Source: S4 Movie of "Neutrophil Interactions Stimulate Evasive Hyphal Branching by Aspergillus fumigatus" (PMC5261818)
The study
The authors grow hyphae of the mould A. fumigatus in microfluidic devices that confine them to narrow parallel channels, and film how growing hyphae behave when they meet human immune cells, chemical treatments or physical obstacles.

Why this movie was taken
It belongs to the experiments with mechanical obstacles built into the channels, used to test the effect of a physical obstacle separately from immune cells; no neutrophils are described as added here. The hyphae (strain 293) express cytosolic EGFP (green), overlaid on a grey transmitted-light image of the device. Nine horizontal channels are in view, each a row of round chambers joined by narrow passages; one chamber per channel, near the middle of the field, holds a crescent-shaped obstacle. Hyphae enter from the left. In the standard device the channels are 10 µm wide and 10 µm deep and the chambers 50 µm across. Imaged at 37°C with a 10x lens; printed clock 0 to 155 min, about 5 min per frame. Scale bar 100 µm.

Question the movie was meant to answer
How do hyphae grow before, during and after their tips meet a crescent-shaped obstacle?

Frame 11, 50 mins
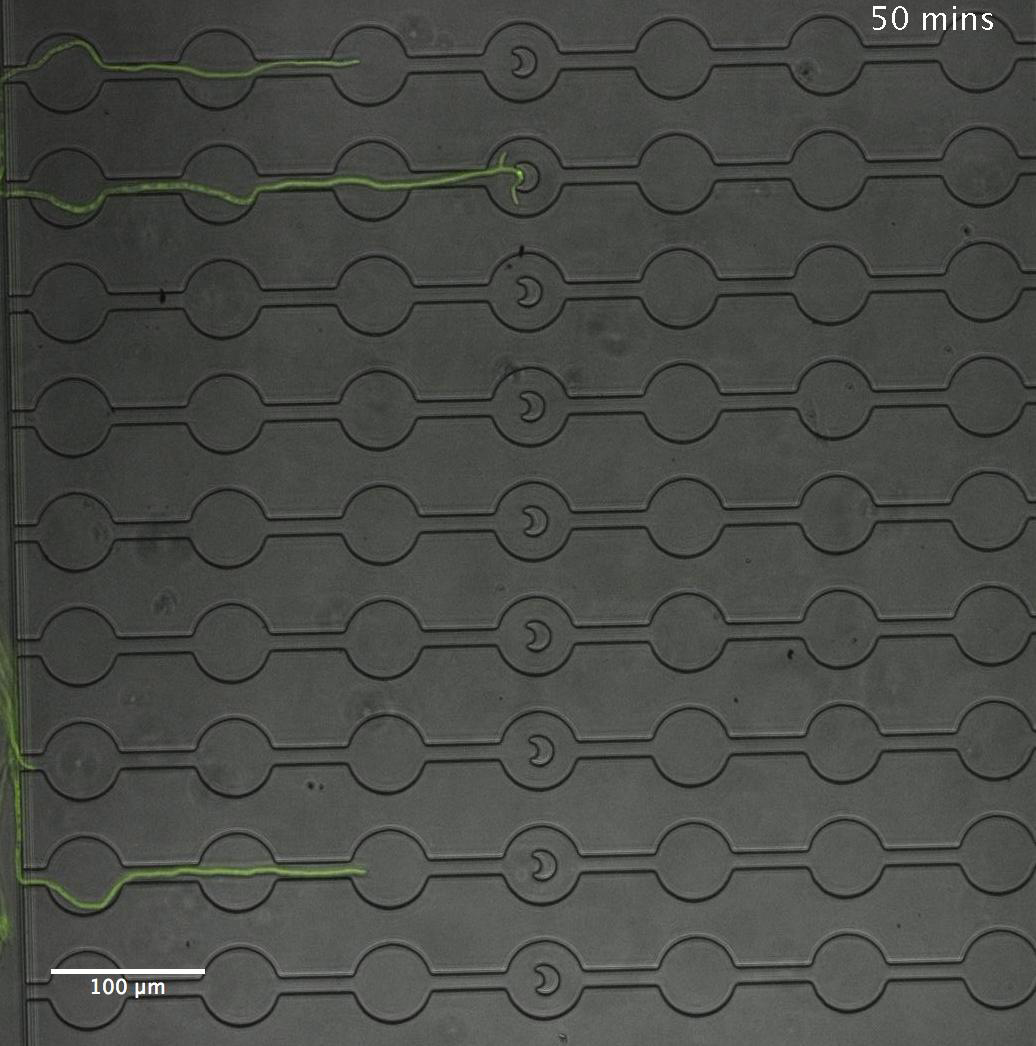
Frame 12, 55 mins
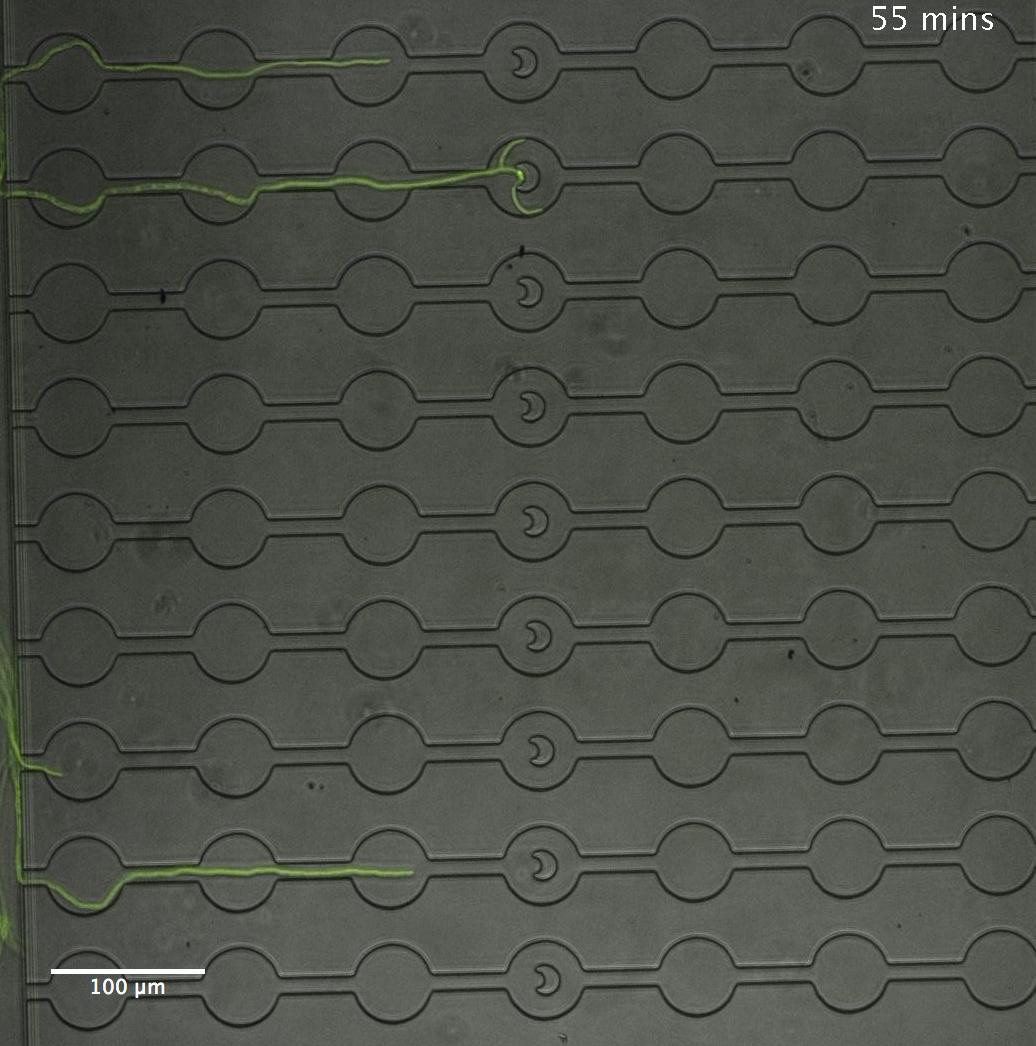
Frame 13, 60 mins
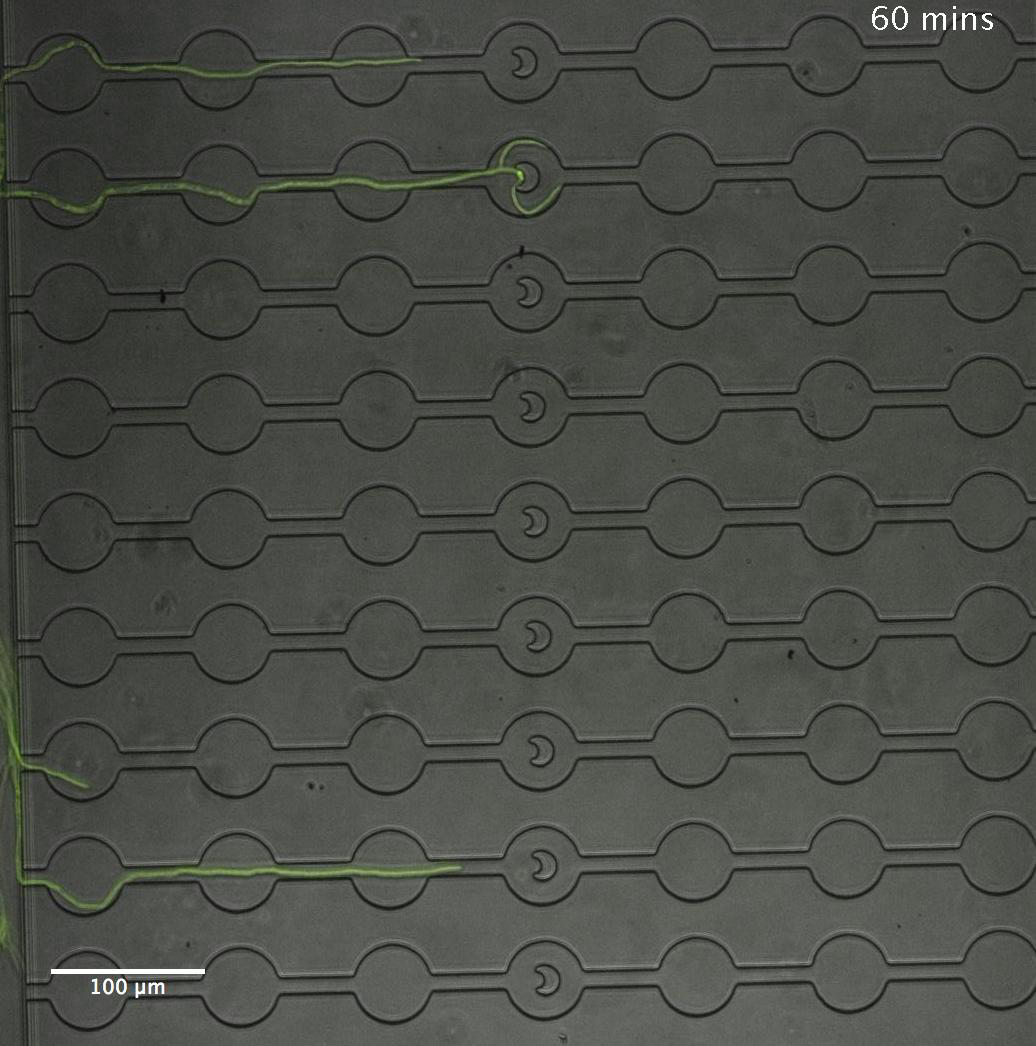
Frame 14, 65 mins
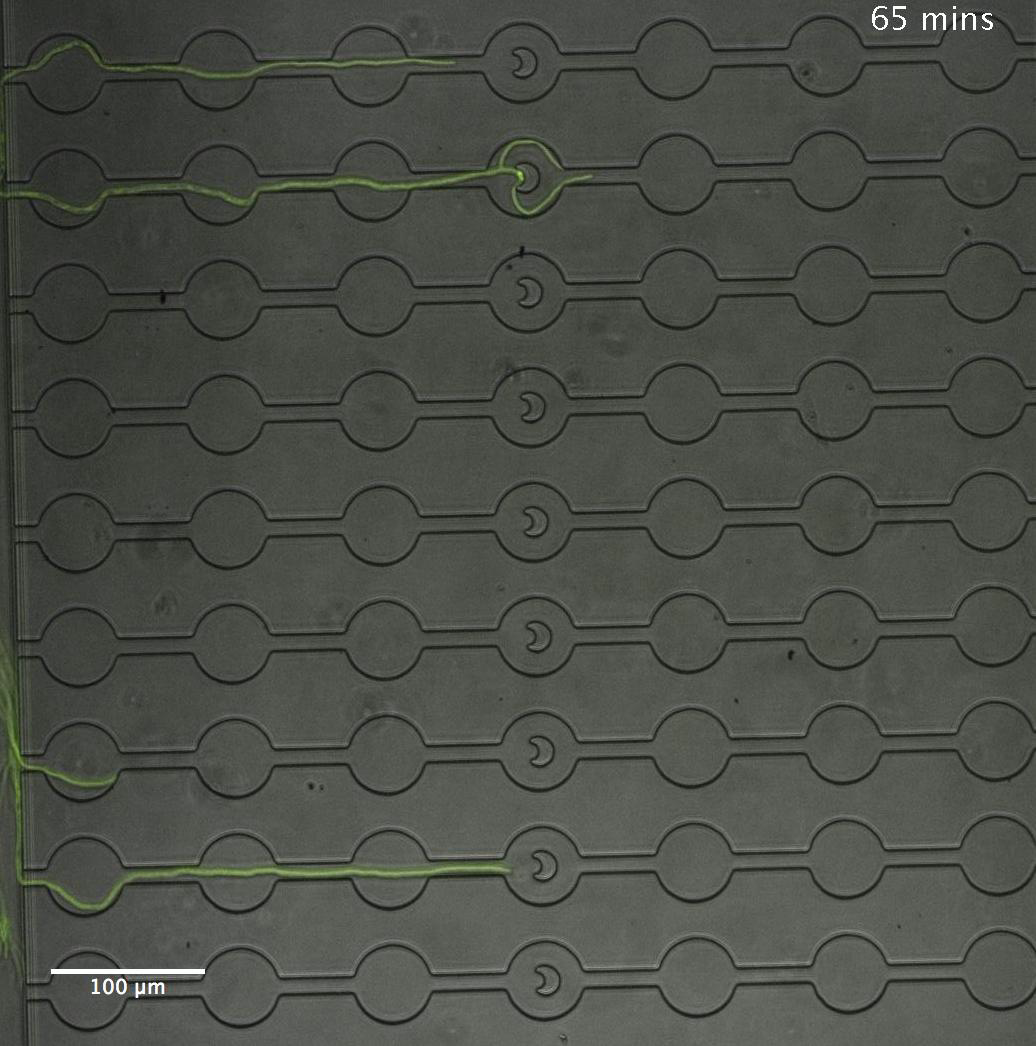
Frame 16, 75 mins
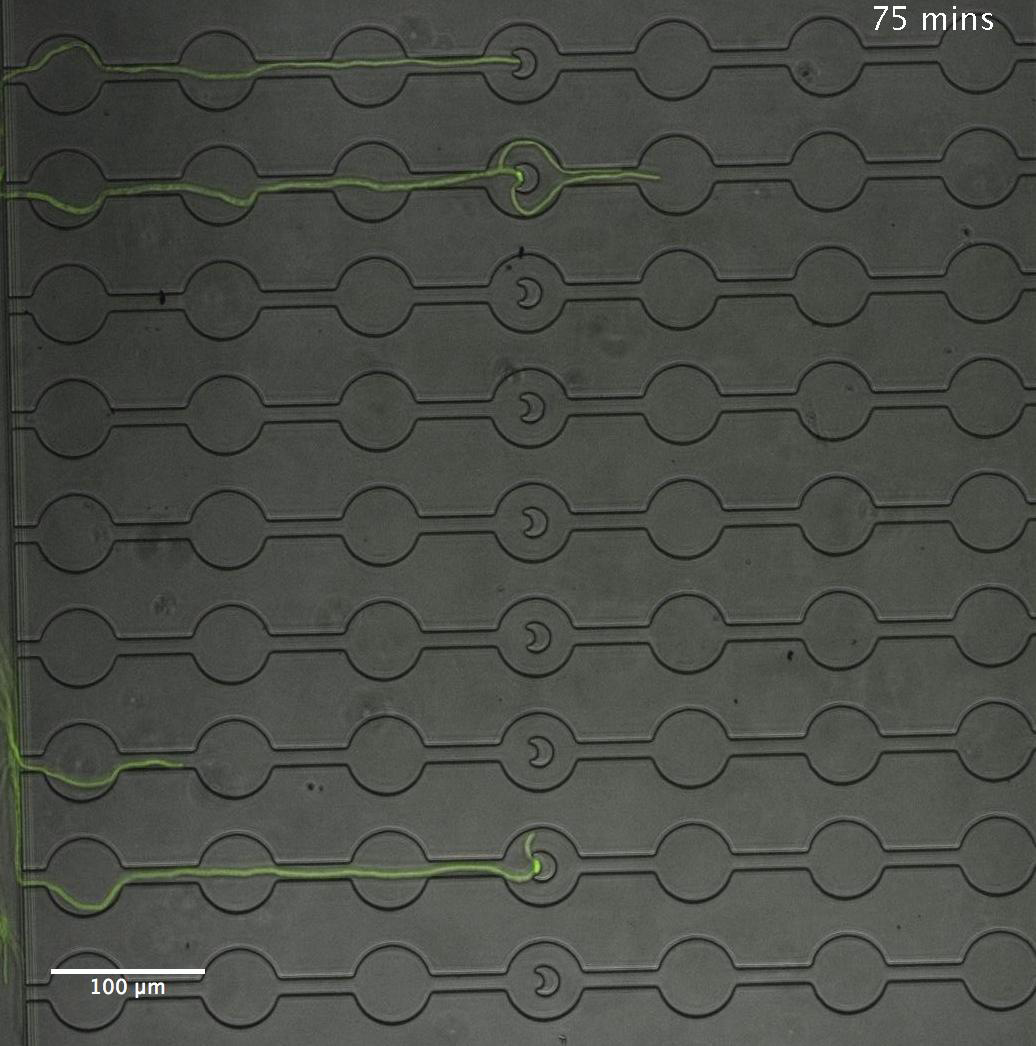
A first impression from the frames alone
The second growing tip emerges on the outer (convex) side of the bowed tube in all four encounters. Seen: the tube behind the blocked apex bows sideways by about 2-4 µm. The extra process then comes off near the crest of the bow, on its convex side: above in three channels and below in the eighth, where the bow was also inverted. Because the side flips with the bow, a fixed device side or flow cue is a poor explanation. Inference: tension in the outer wall or membrane, or vesicles piling up where the tube kinks, may choose the branch site, so the hypha's own thrust would place its new tip. The plainer alternative is that the convex side is simply the side facing open space. There are only four cases, and 5 min sampling could hide the order of events.

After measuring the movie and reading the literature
Blocked mould threads sprout on the bulging side
In four of four mould threads stopped by a crescent-shaped post, the tube bent sideways and another tip came out on the bulging side, but that is also the side the trap leaves open, so bending is not shown to be the cause.

What cannot be done comes first: these movies hold no case in which the bow was prevented or forced to a chosen side, so the proposed cause is untested.

What is seen is simple. A hypha caught by a crescent keeps pushing and its tube moves sideways, by 2.8 um in the second channel, 2.0 um in the top and 4.7 um in the seventh (partly tilt) within one 5-min frame; the eighth is already bowed the other way when first seen in the crescent. In 4 of 4 hyphae the bow is visible one to three frames before the extra tip, and in 4 of 4 that tip leaves on the convex side, up in three and down in the inverted eighth. One caution: in the eighth another strand appears on the concave-side loop in the same frame, f18.

Position is less clear. Distance from the crest is 0-2 um in the second channel and roughly 1-9, 2-10 and 5-12 um in the top, seventh and eighth, depending on how the crest is defined. By eye those three leave beside a crescent horn, which is a way out of the trap. The apex leaves past one horn, the next tip takes the other, and the bow is thrown opposite the apex's turn. Convex side and free exit therefore coincide, and the four agreements are not independent evidence for tension.

S5 is a partial control. In its first trap two tips appear in one frame, one at each horn, from a tube that looks nearly straight; my tracer was too noisy to prove straightness. Of four other traps viewed, two have the second tip on the tilted side, one shows both tips in one frame, and one is unusable. S6 begins after branching. A later snag in the second channel did not give a bow measurement that supports the rule.

The exception is the second channel, whose branch leaves at the crest with open chamber on both sides. It keeps a stretched-wall bias possible, in one hypha.

The paper reports stalling and over 80% branching; Fig 6B appears to show this same hypha without comment on bend or side. The nearest work I opened describes a blocked mycorrhizal hypha bending, arresting and branching toward the opposite corner; others report opposite-going daughter tips and branching with buckling. What remains new is the side agreement in four hyphae of one movie, with its cause unknown.

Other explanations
1. Outer-wall tension, or vesicle build-up at the kink, chooses the site (about 10%). For: side 4/4, order 4/4, second-channel branch at the crest; the sharp bend at the horn also has its outer side there. Against: S5 T1 branches at both horns without a visible bow; possible extra strand on the concave-side loop in the eighth (f18). A later snag of the second-channel hypha (f17-f19) looked supportive, but measured sagitta went -1.2, -0.5, +0.7 um (colour-based): it does not support the rule.
2. New tip avoids the existing tip, independent of bend (about 10%). For: opposite sides 4/4. Not separable here.
3. Fixed device side or flow cue (under 3%). Against: the eighth is inverted, but that is one case.
4. Drift or video compression (under 2%). Colour is stored in blocks, but bow and branches persist in registered grey-level differences.

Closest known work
Nearest, opened by passages: PMC10964749, a mycorrhizal hypha in an obstacle corner bends slightly, arrests, and a new branch emerges shortly behind the tip and grows to the opposite corner. Same sequence; no convex side stated in the passages read.
PMC6613077 (opened by passages): Neurospora hitting a wall head-on splits into two tips growing in opposite directions along it; same two-sided escape.
PMC12109565 (opened by passages): collision-induced branching, in Pycnoporus several diameters behind the apex; mentions blockage, branching and buckling, and proposes turgor and wall strength as drivers.
PMC4762386 (listing only): lateral roots on the convex side of bends, an analogy.
PMC4371639 (listing only): Candida tip asymmetry on contact.
Left as new: only the side agreement with the bow, 4 of 4 hyphae.

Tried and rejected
First crops misplaced, redone. Colour-based bow tracing is unreliable because of blocky chroma: it gave 1.8 um in the seventh at f25, where grey-level tracing gave 0.2 um. Replaced by a check. The same tracer on S5 was noisy (T1 +1.1 to -2.3 um; T2 upper +1.4 to -0.9; T3 top +0.4 to -0.2; T3 second +0.15 to +0.5), so no S5 bow is claimed as measured. My earlier single branch-to-crest distances (7, 10, 12 um) were too exact and are now ranges. Four searches for a convex-side rule in fungi found none; they cover titles and abstracts only.

